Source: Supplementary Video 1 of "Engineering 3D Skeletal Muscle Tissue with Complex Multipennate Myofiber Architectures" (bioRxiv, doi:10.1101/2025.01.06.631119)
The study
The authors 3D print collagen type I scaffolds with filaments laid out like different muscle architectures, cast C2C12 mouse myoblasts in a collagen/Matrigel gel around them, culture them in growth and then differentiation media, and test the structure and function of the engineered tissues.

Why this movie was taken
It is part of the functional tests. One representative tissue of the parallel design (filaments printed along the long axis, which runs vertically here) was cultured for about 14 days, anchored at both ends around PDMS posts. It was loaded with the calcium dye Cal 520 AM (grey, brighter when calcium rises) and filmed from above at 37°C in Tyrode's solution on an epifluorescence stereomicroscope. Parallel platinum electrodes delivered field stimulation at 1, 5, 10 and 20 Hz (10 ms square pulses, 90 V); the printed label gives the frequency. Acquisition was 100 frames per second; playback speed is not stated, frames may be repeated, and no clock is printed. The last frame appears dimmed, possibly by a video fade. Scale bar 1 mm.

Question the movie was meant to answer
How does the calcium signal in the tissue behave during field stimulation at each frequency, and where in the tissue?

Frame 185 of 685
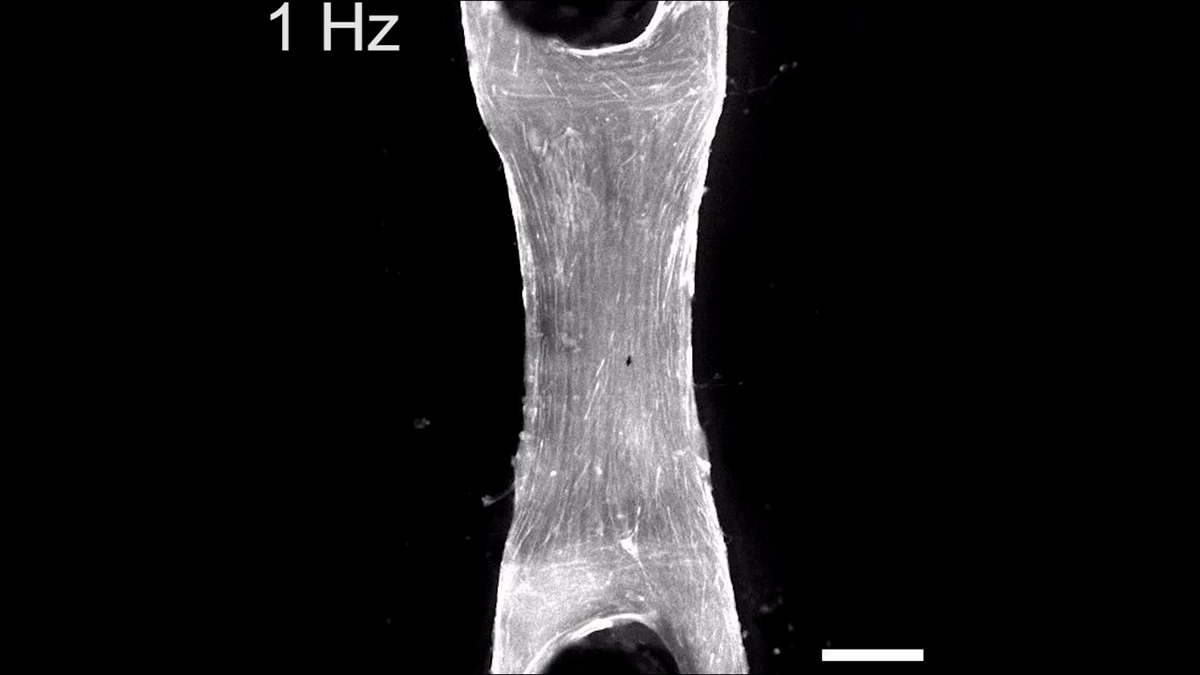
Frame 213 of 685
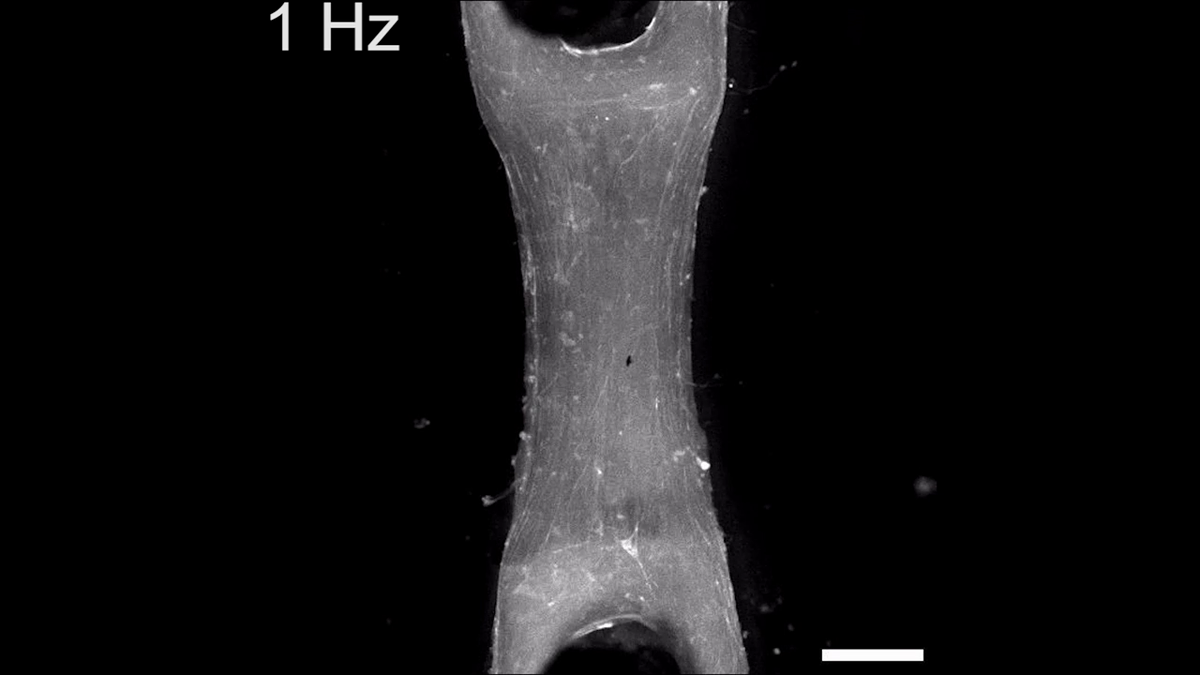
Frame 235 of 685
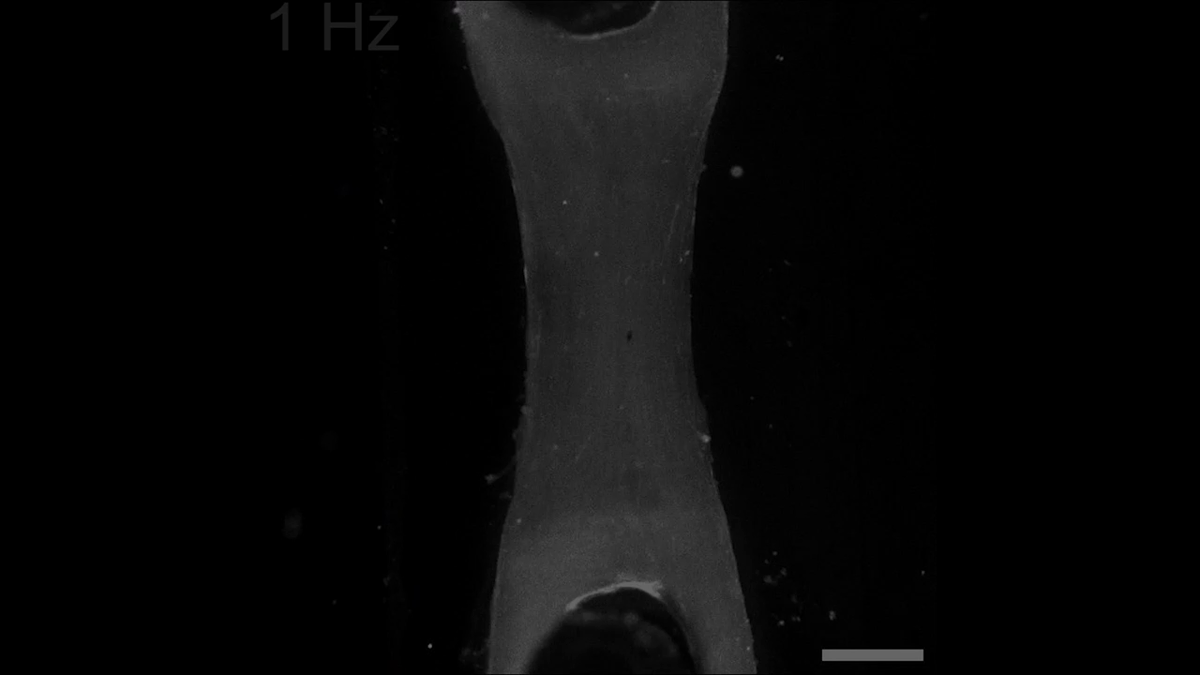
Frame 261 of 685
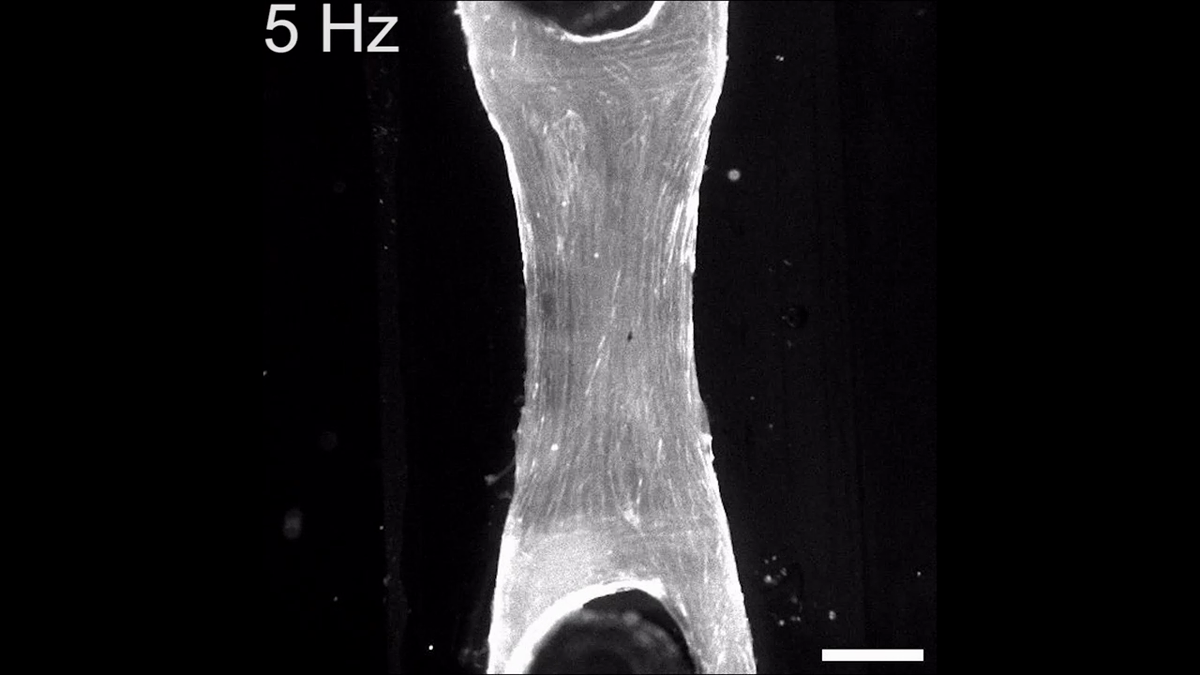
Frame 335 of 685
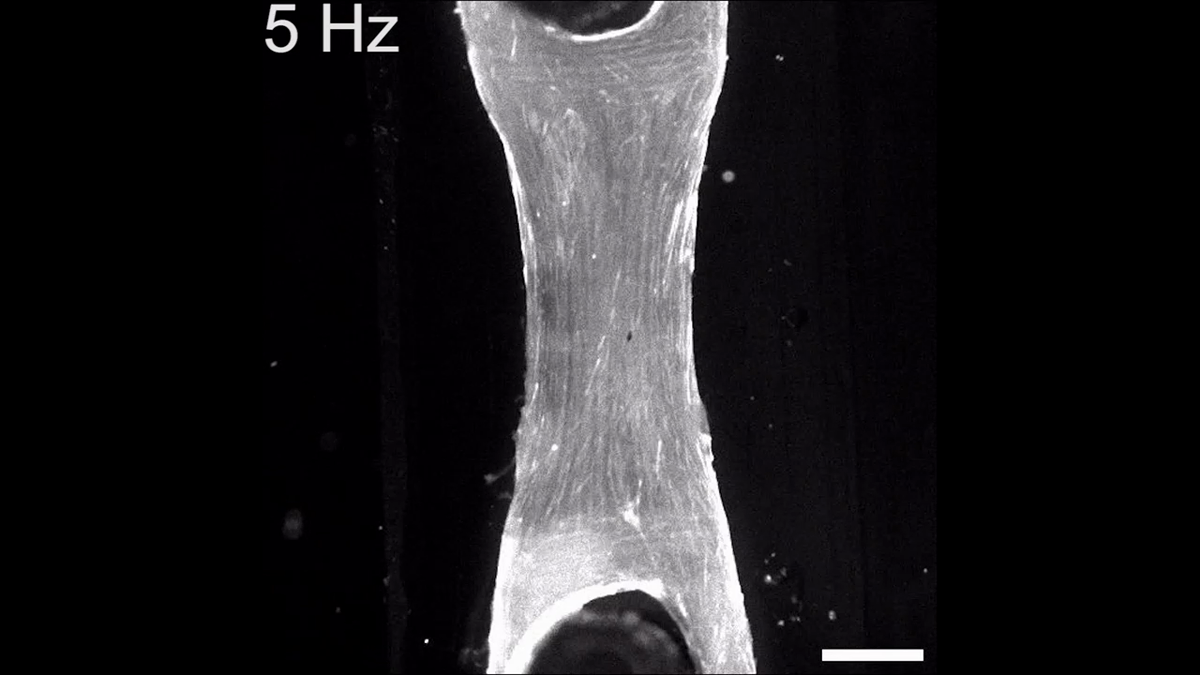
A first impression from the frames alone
The first calcium transient after rest decays more slowly than a paced 1 Hz transient, before any second pulse should have arrived. Frame measurements: five frames after the first 5 Hz response the shaft keeps about two thirds of its Cal 520 rise, whereas after a 1 Hz pulse most of the rise is gone by then. The second 5 Hz rise comes about six frames after the first, so summation cannot explain the slow fall of the first transient. From the third pulse onward the lows deepen to about 15-40% of the rise. Inference: the transient may depend on pacing history, long after rest and shortened by earlier pulses. Possible causes are a second action potential after the first pulse, longer ryanodine receptor opening from full stores, or SERCA that speeds up with activity. The early near-fusion at 10 Hz and the early peak at 20 Hz could share this cause. This differs from the summary, which calls the first two transients summation. Against it: the recordings were cut and repositioned, display scaling may differ, and the start of the 1 Hz train is not analysed.

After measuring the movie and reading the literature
Muscle calcium pulses shorten during 5 Hz pacing
In three of five engineered muscle tissues the first visible calcium pulse of a 5-per-second train fades more slowly than later pulses of that train, but its claimed slowness against once-per-second pulses depends largely on which resting level is used, and the authors' supplementary plot already shows the trend in two of these tissues.

A muscle fibre driven at 5 Hz releases calcium with each pulse and pumps it back before the next. The first reader saw the first release of the train linger longer than a 1 Hz release, and suggested that calcium handling depends on rest. No test of a cellular cause is possible here: there is no voltage record, low-affinity dye or store measurement.

Relative to later pulses of the same train, the lingering is real in 3 of 5 tissues. In the parallel tissue the first pulse keeps 0.73 of its rise and later pulses about 0.4-0.5 at the same delay. It holds in 451 of 451 blocks, in 475 of 476 in the unipennate tissue and in 824 of 834 in the convergent one, without clipped pixels. It precedes the second pulse, so summation cannot cause it. Bipennate and multipennate movies do not show it, though their first responses fall in the fade-in; Fig. S1F agrees for bipennate. The sudden change at the third pulse is mostly a sampling beat. Each architecture is one tissue.

The 1 Hz contrast is not secure. In the authors' Fig. S1D, at 0.15 and 0.20 s the first 5 Hz pulse is at 0.65 and 0.46 and a paced 1 Hz pulse at about 0.67 and 0.44, by eye. A gap appears only after subtracting the raised level between 1 Hz pulses. The single direct control, the convergent 1 Hz clip, goes against a rest effect: first and second pulses decay alike against true rest, but differ against the local baseline.

The mechanism is inference. I lean weakly, about 30%, towards declining release seen through a nearly saturated dye. Against it, blocks with larger responses are not slower (r=-0.26, -0.19, -0.03 in the three tissues), first peaks are lower than later ones, and wild-type adult fibres keep rising in 100 Hz trains. Faster uptake and prolonged first discharge remain open; the low, flat first unipennate response fits the latter.

The paper plots the trend for two of these tissues in Fig. S1D and E, without comment in the passages read. Fig. 7 has no calcium data. Force troughs deepen too, but also in bipennate, where calcium does not, so force is not clean support. The nearest opened result is sag, briefer twitches early in unfused trains of native muscle. What is left is a modest, already plotted trend, and a warning that baseline choice can create apparent differences in calcium decay.

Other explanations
1. Activity-speeded calcium uptake, about 25%. FOR: in S1D later 5 Hz troughs (0.24-0.27) are below the paced 1 Hz pulse at the same delay (about 0.44). AGAINST: smaller release predicts the same; absent in 2 of 5 tissues. Untested.

2. Prolonged, delayed or repeated discharge after the first pulse, about 20%. FOR: the unipennate first response is low and flat (33.7, 36.9, 33.7); after-bumps follow 1 Hz pulses at about 0.25-0.35 s. AGAINST: those bumps come later than the 0.15-0.2 s window; bump size does not track slowing (r=0.06); slowing is uniform although the authors report uncoupled myotubes.

3. Longer release from full stores after rest, about 10%. AGAINST: convergent first 1 Hz pulse from rest is not prolonged; bipennate first trough is deep.

4. Display, fade or sampling artefact, about 10% for the trend. It explains the step at pulse 3 but not the matched-phase difference in unsaturated, fade-corrected pixels, nor S1D and S1E.

5. Motion or another cause, about 5%. Motion is at most 0.7 px in the main movie.

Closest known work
NEAREST OPENED: PMC5358005 (passages). Same: responses become briefer early in an unfused train of fast muscle ('sag'). Differs: force in native EDL/soleus, with a phosphate and crossbridge mechanism, not calcium.

Source Fig. S1D/E (opened): the same experiment, trend plotted, not discussed in the passages read.

PMC10284414 (passages): model of sag; mentions reduced release and accelerated uptake for later fatigue. Differs: force model, cat muscle.

PMC3229475 (passages): release flux peaks early, then declines by inactivation and store depletion; fluo-4 needs correction for saturation and lag. AGAINST my leading cause: wild-type transients keep rising in a 100 Hz train; they decline only without calsequestrin-1. Differs: adult fibres, higher rate.

PMC5760720 (passages): human engineered bundles, GCaMP6 amplitude rises with frequency; no pulse-by-pulse decay in the passages seen.

PMC5021327 (search opening only): unfused tetanus as non-equal twitch-like responses.

LEFT AS NEW: only the matched-phase measurement, its presence in the convergent movie (not plotted), and the baseline control. I found no paper on first-pulse calcium decay in C2C12 tissue trains, in nine searches.

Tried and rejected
- Frame-by-frame lows: rejected, the 6.28-frame period beats against 2-frame sampling; matched-phase comparison used.
- Saturated pixels: excluded, effect stays.
- Local patch of fibres: rejected, 451 of 451, 475 of 476 and 824 of 834 blocks.
- After-bumps as the source: no correlation, r=0.06.
- Dye ceiling predicts slower decay where dF/F is larger: not found; probability lowered.
- Brightness ratios between clips: rejected, black levels differ.
- Bipennate and multipennate first response: inside the fade-in, not trusted.
- Earlier draft counted two positive tissues and called convergent weak; the block count moved it to three. It also said seven searches; there were nine.

